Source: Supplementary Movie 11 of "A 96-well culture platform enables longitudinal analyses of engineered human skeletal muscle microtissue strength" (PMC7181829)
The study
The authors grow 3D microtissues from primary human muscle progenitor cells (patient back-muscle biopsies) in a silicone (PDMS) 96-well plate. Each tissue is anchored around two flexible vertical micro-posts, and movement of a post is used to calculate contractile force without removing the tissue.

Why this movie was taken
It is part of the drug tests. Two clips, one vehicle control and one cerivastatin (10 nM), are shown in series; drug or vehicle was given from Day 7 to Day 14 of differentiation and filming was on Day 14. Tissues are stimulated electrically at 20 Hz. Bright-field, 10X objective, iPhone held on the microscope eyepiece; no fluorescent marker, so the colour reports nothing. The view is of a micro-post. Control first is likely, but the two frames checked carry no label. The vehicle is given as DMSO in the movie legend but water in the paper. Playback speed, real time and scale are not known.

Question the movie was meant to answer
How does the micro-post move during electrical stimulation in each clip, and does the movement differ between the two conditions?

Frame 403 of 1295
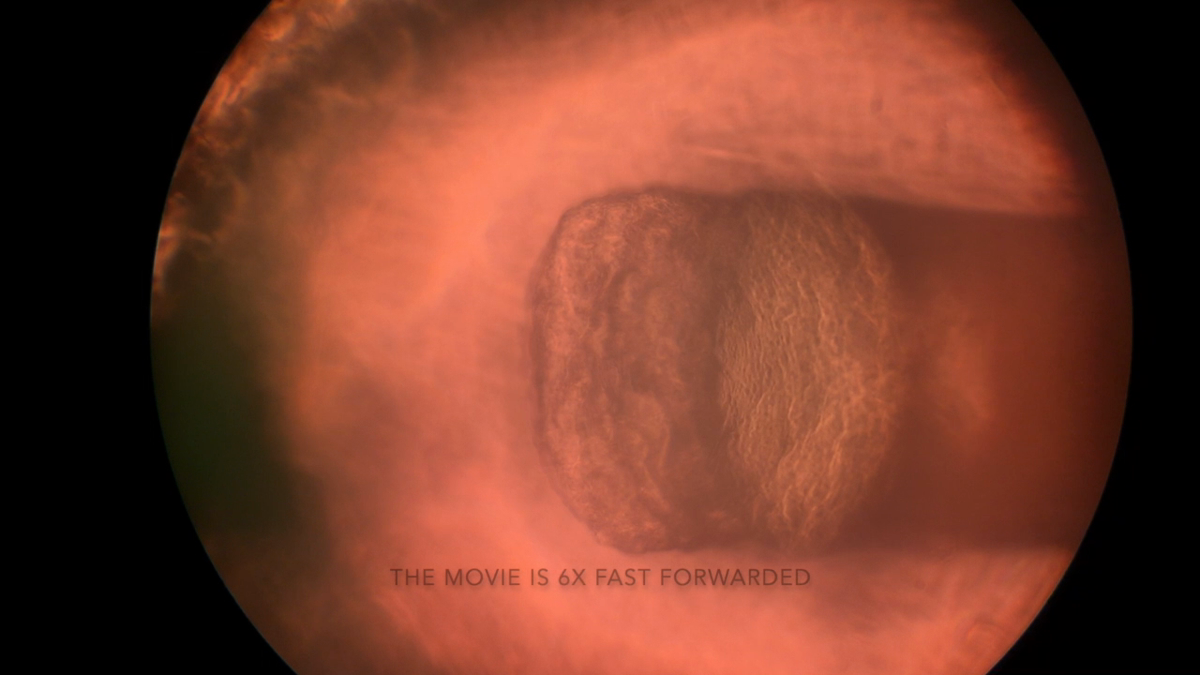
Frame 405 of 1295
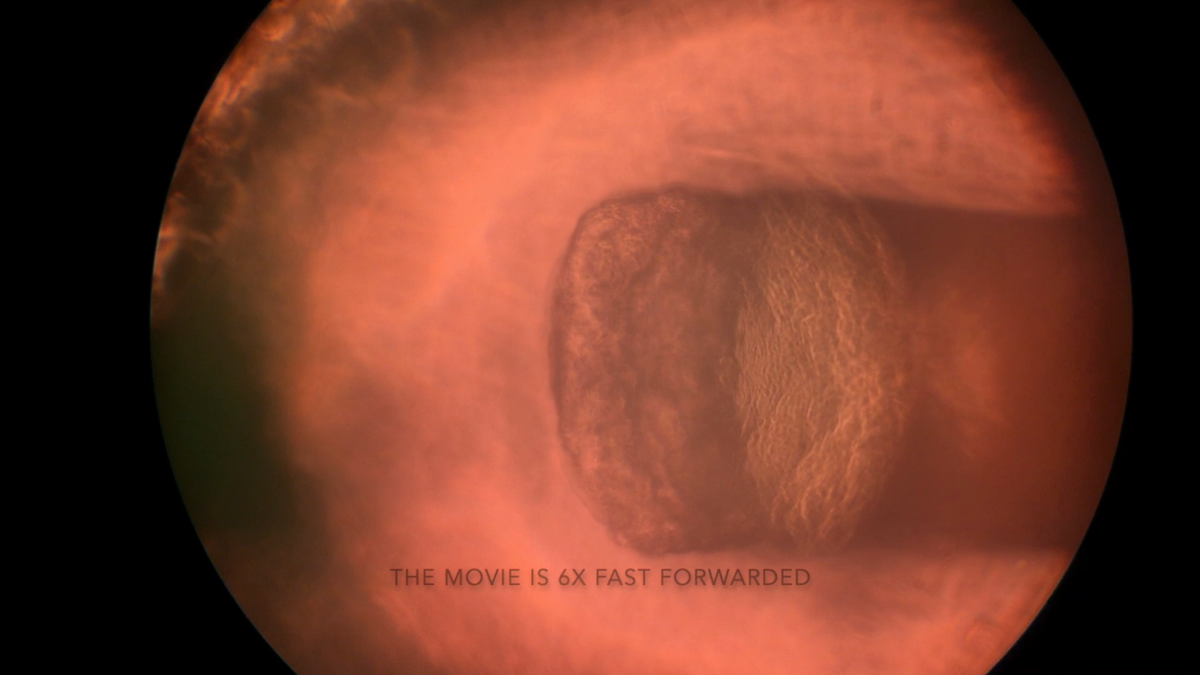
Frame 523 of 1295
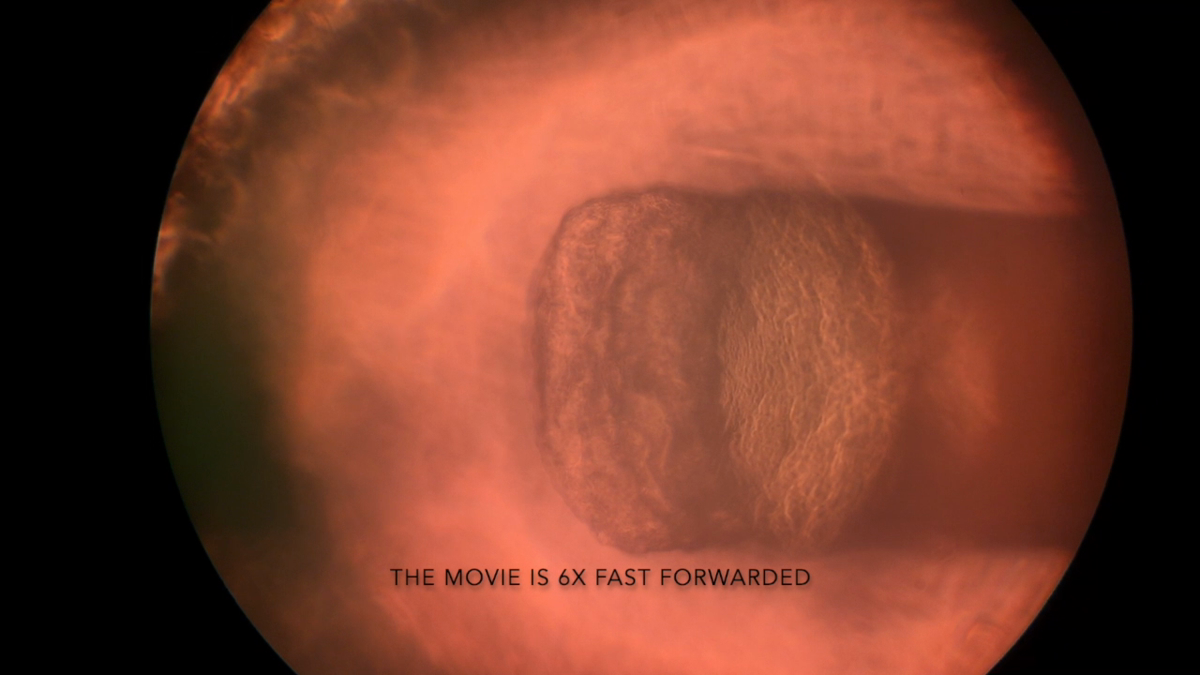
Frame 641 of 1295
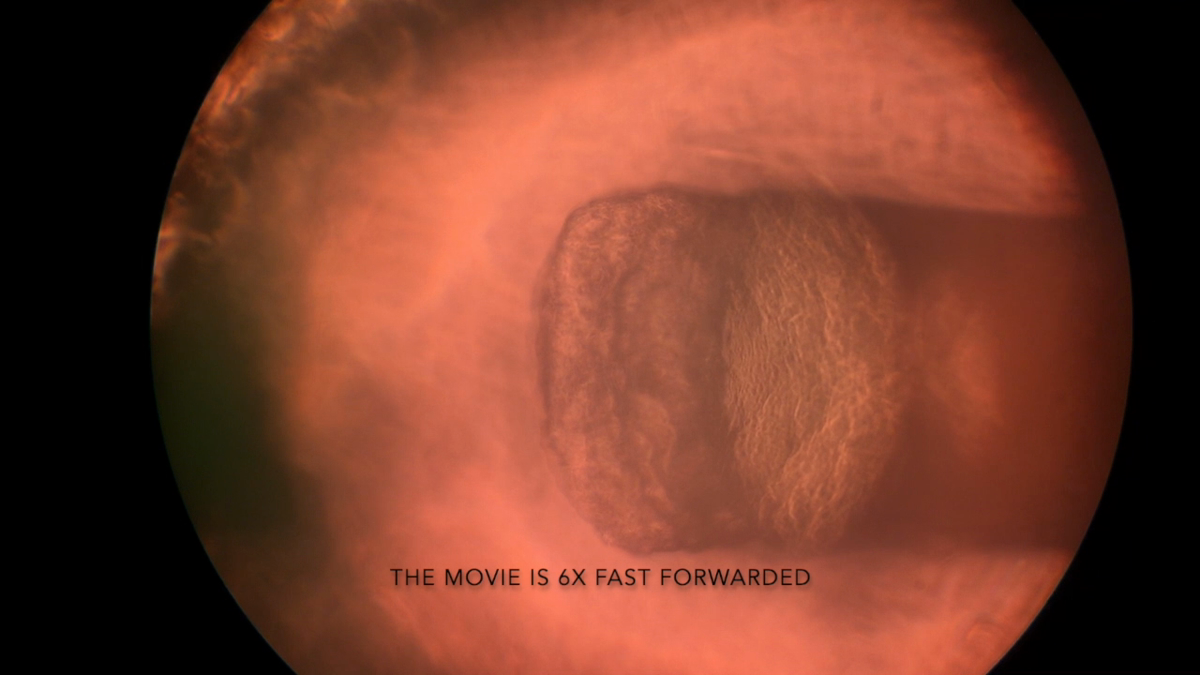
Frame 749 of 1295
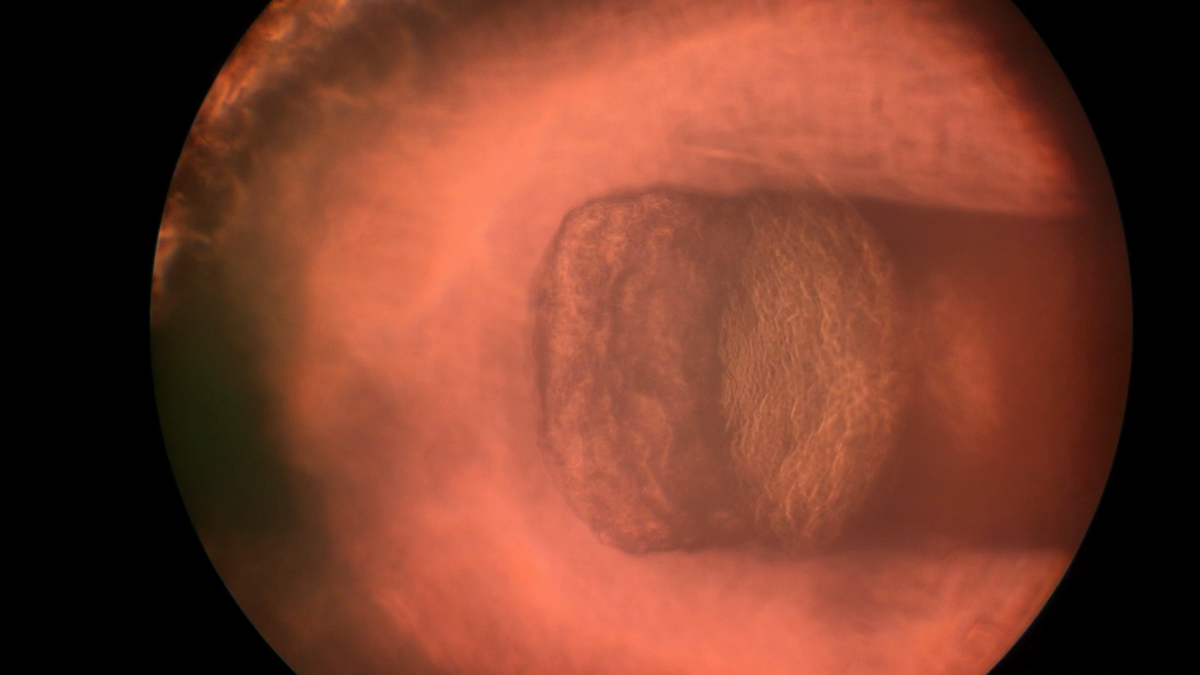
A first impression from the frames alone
Small extra twitches emerge only after repeated tetani and become more frequent. Seen: the notes record no small movement in the initial rest or between pulls 1 and 2, then one near 535 before pull 3, one near 598 before pull 4, two (655, 670) before pull 5 and two (727, 742) after it. Each moves the post under 1% of its width while the well stays still. The sequence 0, 0, 1, 1, 2, 2 suggests activity that builds with stimulation history rather than constant spontaneous beating. Inference: earlier trains may leave myotubes calcium-loaded or slightly depolarised by potassium outside the cells, so a subset fires unprompted. Stray stimulator pulses remain a strong alternative. The background mentions no such activity.

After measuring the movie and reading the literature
Extra small muscle twitches between later stimulated contractions
One lab-grown human muscle made small, similar-sized extra twitches in all four pauses after its second and later forced contractions, but seven of eight other filmed tissues did not, and the rise in twitch number can be explained by when each next contraction began.

The cause of these twitches was not tested: no stimulator record, calcium signal or drug block exists for this recording. The count also speaks against generality, since seven of eight other post clips are silent in their pauses.

In the one control tissue the twitches are real. Six clear twitches occupy four of four pauses after trains 2 to 5. Each moves the post 2.3-3 px, 6-8% of the largest tetanus, against 0.02 px noise, with the well still. Movie S4 proves to be the same recording at finer sampling. It shows the twitches in the first four pauses as smooth rises and slower decays, which confirms them without replicating them.

The first reader's sequence 0, 0, 1, 1, 2, 2 needs correction. A 0.3 px event occurs at frame 376, before any train, and a weak event follows train 1 (0.74 S4-px against 4.8-5.3 later). In pauses 4 and 5 the second twitch follows the first by 15 frames; in pauses 2 and 3 the next train starts within 9 and 6 frames. The rise in number may therefore be truncation. What remains is a sevenfold size jump after train 2 and a delay from tetanic peak that falls from 39 to 30 frames across pauses 2 to 5. The weak pause-1 event came earlier than the pause-2 twitch, so even the delay is not a steady trend.

I favour spontaneous firing by a coupled subset of myotubes. The paper reports spontaneous contraction and calcium transients in these tissues, S1 shows rhythmic motion at rest, and human myobundles twitch spontaneously, rarely beyond two weeks. A weak or accidental pulse is the main rival: twitches fall 6-9 frames before trains 3, 4 and 5, and the irregular train spacing suggests hand triggering. The twitches rise more slowly than trains begin, but that test is weak, because a train can deliver several pulses in the sampling step.

The IGF-1 tissue is the only partial repeat: bumps after train 4 in two post regions while the well hardly moves, but none after train 5. That is one of five pauses.

The source paper does not describe the twitches. Force is taken from peaks; Fig. 3d has unlabelled shoulders; Figs 5 and 6 and Supplementary Figs 6 and 7 do not address them. This is probably ordinary spontaneous activity, with an unproven dependence on preceding tetani. Stimulator logging, long rests before and after trains, and tetrodotoxin would decide.

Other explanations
1. Stray, weak or manual stimulator pulse, about 28%. For: twitches fall 6-9 frames before trains 3, 4 and 5; train spacing varies (63-72 frames), consistent with hand triggering; the same generator also gives 0.5 Hz pulses; Supp. Fig. 6 shows the generator but no log for this recording. Against: slower rise than trains (weak test, above); first twitches of pauses 4 and 5 come 21 and 24 frames before the next train or cut; 7 of 8 other clips have none.
2. Constant spontaneous beating with no history effect, about 20% (within the 65%). For: pause length explains the count. Against: the 42-frame initial rest has one event about tenfold smaller, and pause 1 only a weak one.
3. Stage, phone or codec artefact, under 3%. Against: well still; only the post moves; S4, separately encoded, shows smooth twitches.
4. Movement from the other post or a neighbour, about 4%; outside the view, not testable.

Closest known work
Nearest: PMC7181829 (source, opened): same tissues contract spontaneously; shown at rest and earlier. PMC4337710 (opened, passages): human myobundles twitch spontaneously for a few days, rarely beyond 2 weeks; no dependence on previous tetani in the passages read.
Left as new: only the timing between tetani, in one tissue, with a size jump after train 2.
Abstracts only: PMC5760720 (spontaneously contracting hPSC myotubes, 2D); PMC11461784 (t-tubule potassium and myotonia); PMC9834395 (DM1 myotubes). Seven title/abstract searches found no post-tetanic twitching in engineered human muscle; that is not proof of absence.

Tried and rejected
Well or camera drift as cause (well flat). S4 as independent repeat: same recording (peak ratio 1.58-1.59 for all five trains). One linear time map from S4 to main: r=0.93 only, playback non-uniform, so its 'main' times were dropped. My first delay values (36, 33, 30, 27) were read by eye; replaced by a check. S12 control step at 700 is the slow start of train 5. First IGF-1 tracking failed on large moves; replaced by template matching and repeated on two post regions and the well. The rise-rate argument against a stimulator pulse was downgraded to weak.

